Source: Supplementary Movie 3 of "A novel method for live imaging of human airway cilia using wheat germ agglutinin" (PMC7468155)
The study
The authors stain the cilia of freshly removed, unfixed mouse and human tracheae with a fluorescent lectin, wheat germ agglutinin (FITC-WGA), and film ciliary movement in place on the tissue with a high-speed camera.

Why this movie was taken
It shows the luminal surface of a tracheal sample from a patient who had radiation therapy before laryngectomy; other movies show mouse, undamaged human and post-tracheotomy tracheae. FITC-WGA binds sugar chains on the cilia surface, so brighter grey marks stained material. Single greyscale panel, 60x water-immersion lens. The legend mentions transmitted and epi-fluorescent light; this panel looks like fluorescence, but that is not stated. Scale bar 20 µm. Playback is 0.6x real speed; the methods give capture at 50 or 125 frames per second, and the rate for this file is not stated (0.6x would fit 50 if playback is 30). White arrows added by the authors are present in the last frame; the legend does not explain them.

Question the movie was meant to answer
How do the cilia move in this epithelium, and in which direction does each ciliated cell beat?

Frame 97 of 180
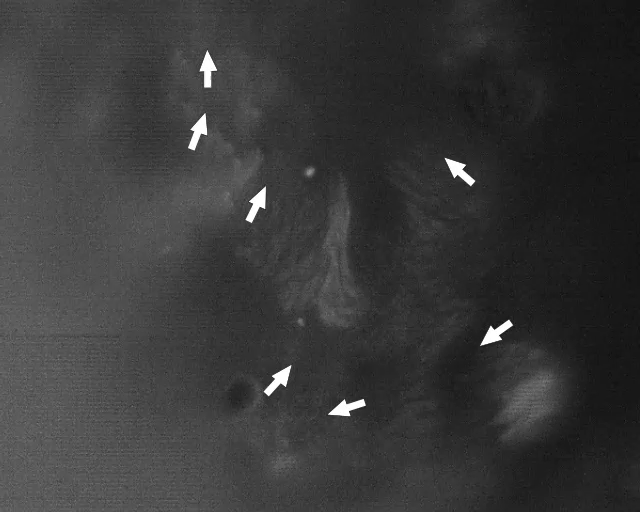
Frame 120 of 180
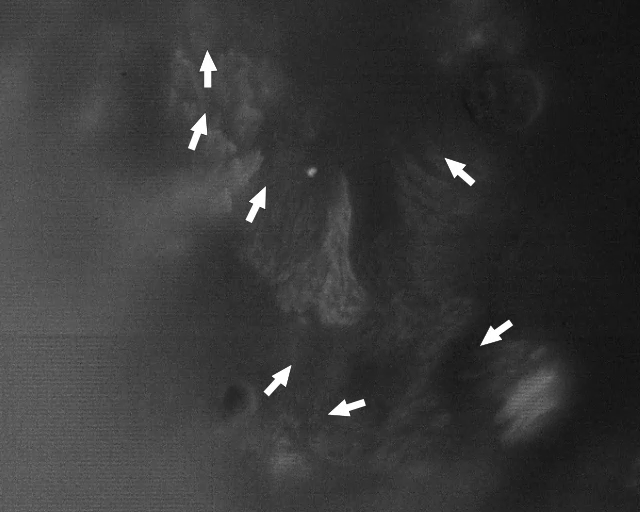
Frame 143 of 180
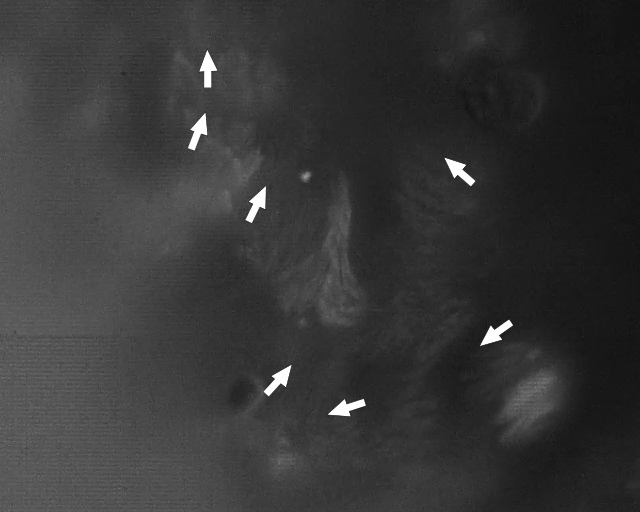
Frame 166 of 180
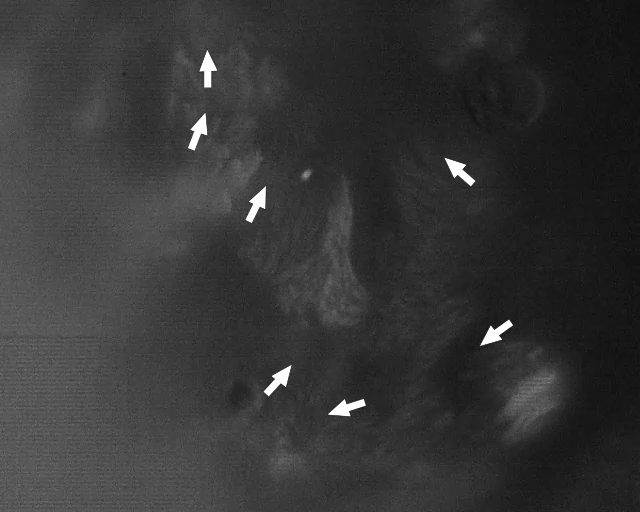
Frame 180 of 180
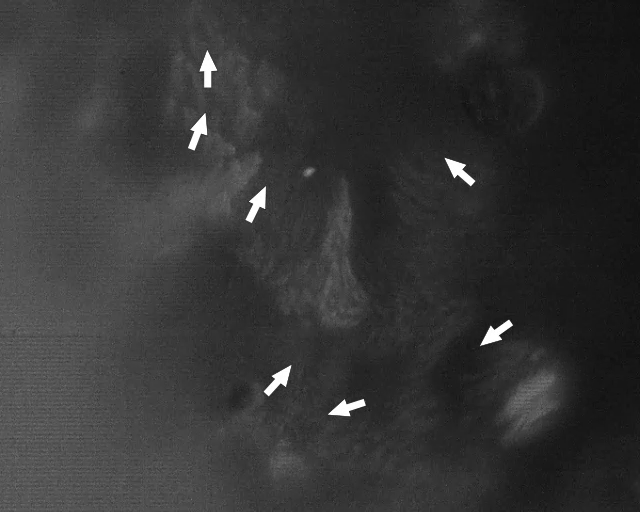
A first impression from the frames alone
The static tuft lies close to the bisector of the two flanking stroke directions, as if it sits on a convergence line. The arrow on the particle's side leans toward the tuft's tip and inward. The arrow across the tuft also leans tipward and inward, from the opposite side. By eye, their mean direction lies within roughly 10-15 degrees of the tuft's base-to-tip axis, and the tuft tapers that way. Convergent strokes would sweep sticky WGA-positive mucus or matted cilia together and draw them into a tapered strand. The tuft would then be a product of disturbed polarity rather than an unrelated clump. The faster legs of the particle and, less clearly, of the opposite strands agree with these arrows. The causal link is inference, and one tuft could align by chance.

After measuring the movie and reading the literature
Still tuft's line-up with strokes looks coincidental
In one irradiated human windpipe sample, a single motionless, tapering bundle of stained fibres points very roughly midway between the beating directions drawn on either side, but the match is loose and no better than chance, and nothing seen shows that the strokes swept it together.

The tests that would decide this claim, namely many tufts, free beads, a mucolytic wash or watching a tuft form, cannot be run: there is one tuft (1 field, 1 patient) and only 96 independent frames. The stated frames, 97-180, replay frames 1-84 with arrows drawn on.

What is seen. A bright striated tuft about 25 um long tapers upward at the centre of an irradiated tracheal surface. It is nearly still: 0.31-0.57 px per frame from base to tip, using jitter measured outside it, against 1.35 and 1.88 in beating patches. The tip may move slightly. The authors' arrows on either side point at 63 and 137 degrees, bisector 100; the tuft axis is mostly 84-90. So the reader's rough geometry holds.

What counts against it. Of 21 arrow pairs, 4 bisect within 15 degrees of the tuft, about what a random axis gives. Of 12 left-right combinations of arrow and pixel directions, 3 fall within 15 degrees. Of 600 random pairs of flank boxes, 3% do, fewer than the 8% expected by chance. Two of five right-side boxes have their fast direction away from the tuft. Near the base, left and right arrows almost oppose each other, and right-hand strands stop about 6 um short. Two particles do not drift toward the tuft, though they look attached.

What counts against my own reading. The left neighbours' grain is mixed (82, 59 and 76 degrees), so 'it follows its own patch' is only partly supported. The flow method recovers the direction in normal Movie 2 but may lean 10-15 degrees toward horizontal, which could exaggerate the misfit. An 8% directed chance is not negligible.

Elsewhere, 0 of 3 other movies show a comparable tuft. Of two other still bundles in this movie, one is untestable and one lies parallel to its neighbours, without convergence.

What is untested: cause and composition. Matted cilia fit best, but mucus, WGA clumping (the authors note it may hamper beating) or a cell on its side remain open.

The paper reports disordered direction (SD 1.29) and shows the tuft, unmarked, in Fig 4B; its SEM shows tapered ciliary clumps. The nearest opened outside papers concern mucus strands turned by anchoring (PMC10661087) and beat-driven swirls (PMC5799192); neither tests this.

Verdict: a real still tuft, a loose alignment consistent with chance, and no support for a tuft made by converging strokes.

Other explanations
Two separate questions.
CAUSE OF ALIGNMENT
1. Convergent strokes swept it together (reader): about 8%. For: arrow bisector 10-18 deg away; taper. Against: 6 um gap, opposed arrows at the base, 2 of 5 right-side boxes fast away from the tuft, random boxes 3%. No flow test possible.
2. Tuft placed by flow or anchoring in another way (for example mucus pinned at one end, pulled upward): about 12%. For: upper four arrows average 88 deg. Against: no drift or flow seen; untested.
WHAT THE TUFT IS
1. Matted, non-beating cilia of one or more cells, about 50%. For: striations, still neighbours, left fibres entering the shaft, tapered bundles in SEM. Against: 25 um length; SEM drying also bundles cilia.
2. Mucus or WGA-clumped strand, about 25%. For: length; the authors say WGA aggregation may hamper beating, and stained mouse trachea beats about 15% slower. Against: no unstained view or mucin marker.
3. Dislodged cell on its side or a fold, about 15%. For: size, rounded broad end, taper. Against: fibres run continuous with neighbours. Not excluded.
4. Something else, about 10%.
An image artefact of stillness is excluded: other parts of the same frames move.

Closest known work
NEAREST OPENED: PMC7468155 (source, read in full). Same field, arrows and disordered direction; it does not discuss the tuft. Left as new: only that one still tuft exists there, with no established relation to strokes.
PMC10661087 (opened, passages): model of mucus strands that stick to goblet-cell mucus, reorient and can become trapped. Same: flow and anchoring set a strand's axis. Differs: long moving strands in uniform flow, ending orthogonal to it.
PMC5799192 (opened, passages): beat directions organise mucus swirls in human cultures. Differs: rotation, no static tuft.
PMC9060506 (opened for WGA and tether, no match; otherwise abstract): elastic strands in CF pigs.
PMC12779159 (opened for stagnation and convergence terms, no match; otherwise abstract).
PMC5596833 and PMC7242329 (abstracts only): anchored mucus bundles; hydrodynamic alignment of beating.
No paper found (7 searches) relates a static tuft's axis to flanking strokes.

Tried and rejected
- Frames 97-180 as independent data: rejected, replay.
- Tuft motion in raw flow: jitter shared with distant static areas; repeated with jitter measured only outside the tuft to avoid circularity.
- Kymographs along the arrows: too noisy for stroke sign.
- First registration failed on a library argument, redone.
- Positive control: flow method on Movie 2 gave 160-186 deg in 5 of 5 patches against a published cluster of about 145-170 deg read by eye: works, perhaps with a 10-15 deg lean.
- Bright blob as a second tuft: grain 40 deg, but flank stroke signs are unreadable (skew 0.1 and 0.08), so untestable.
- Own-patch-grain explanation: only partly supported, since middle left grain is 31 deg off.
- Particle drift toward the tuft: none, but the particles look attached.
- Long-lag replay in other movies: none found in the frames tested.

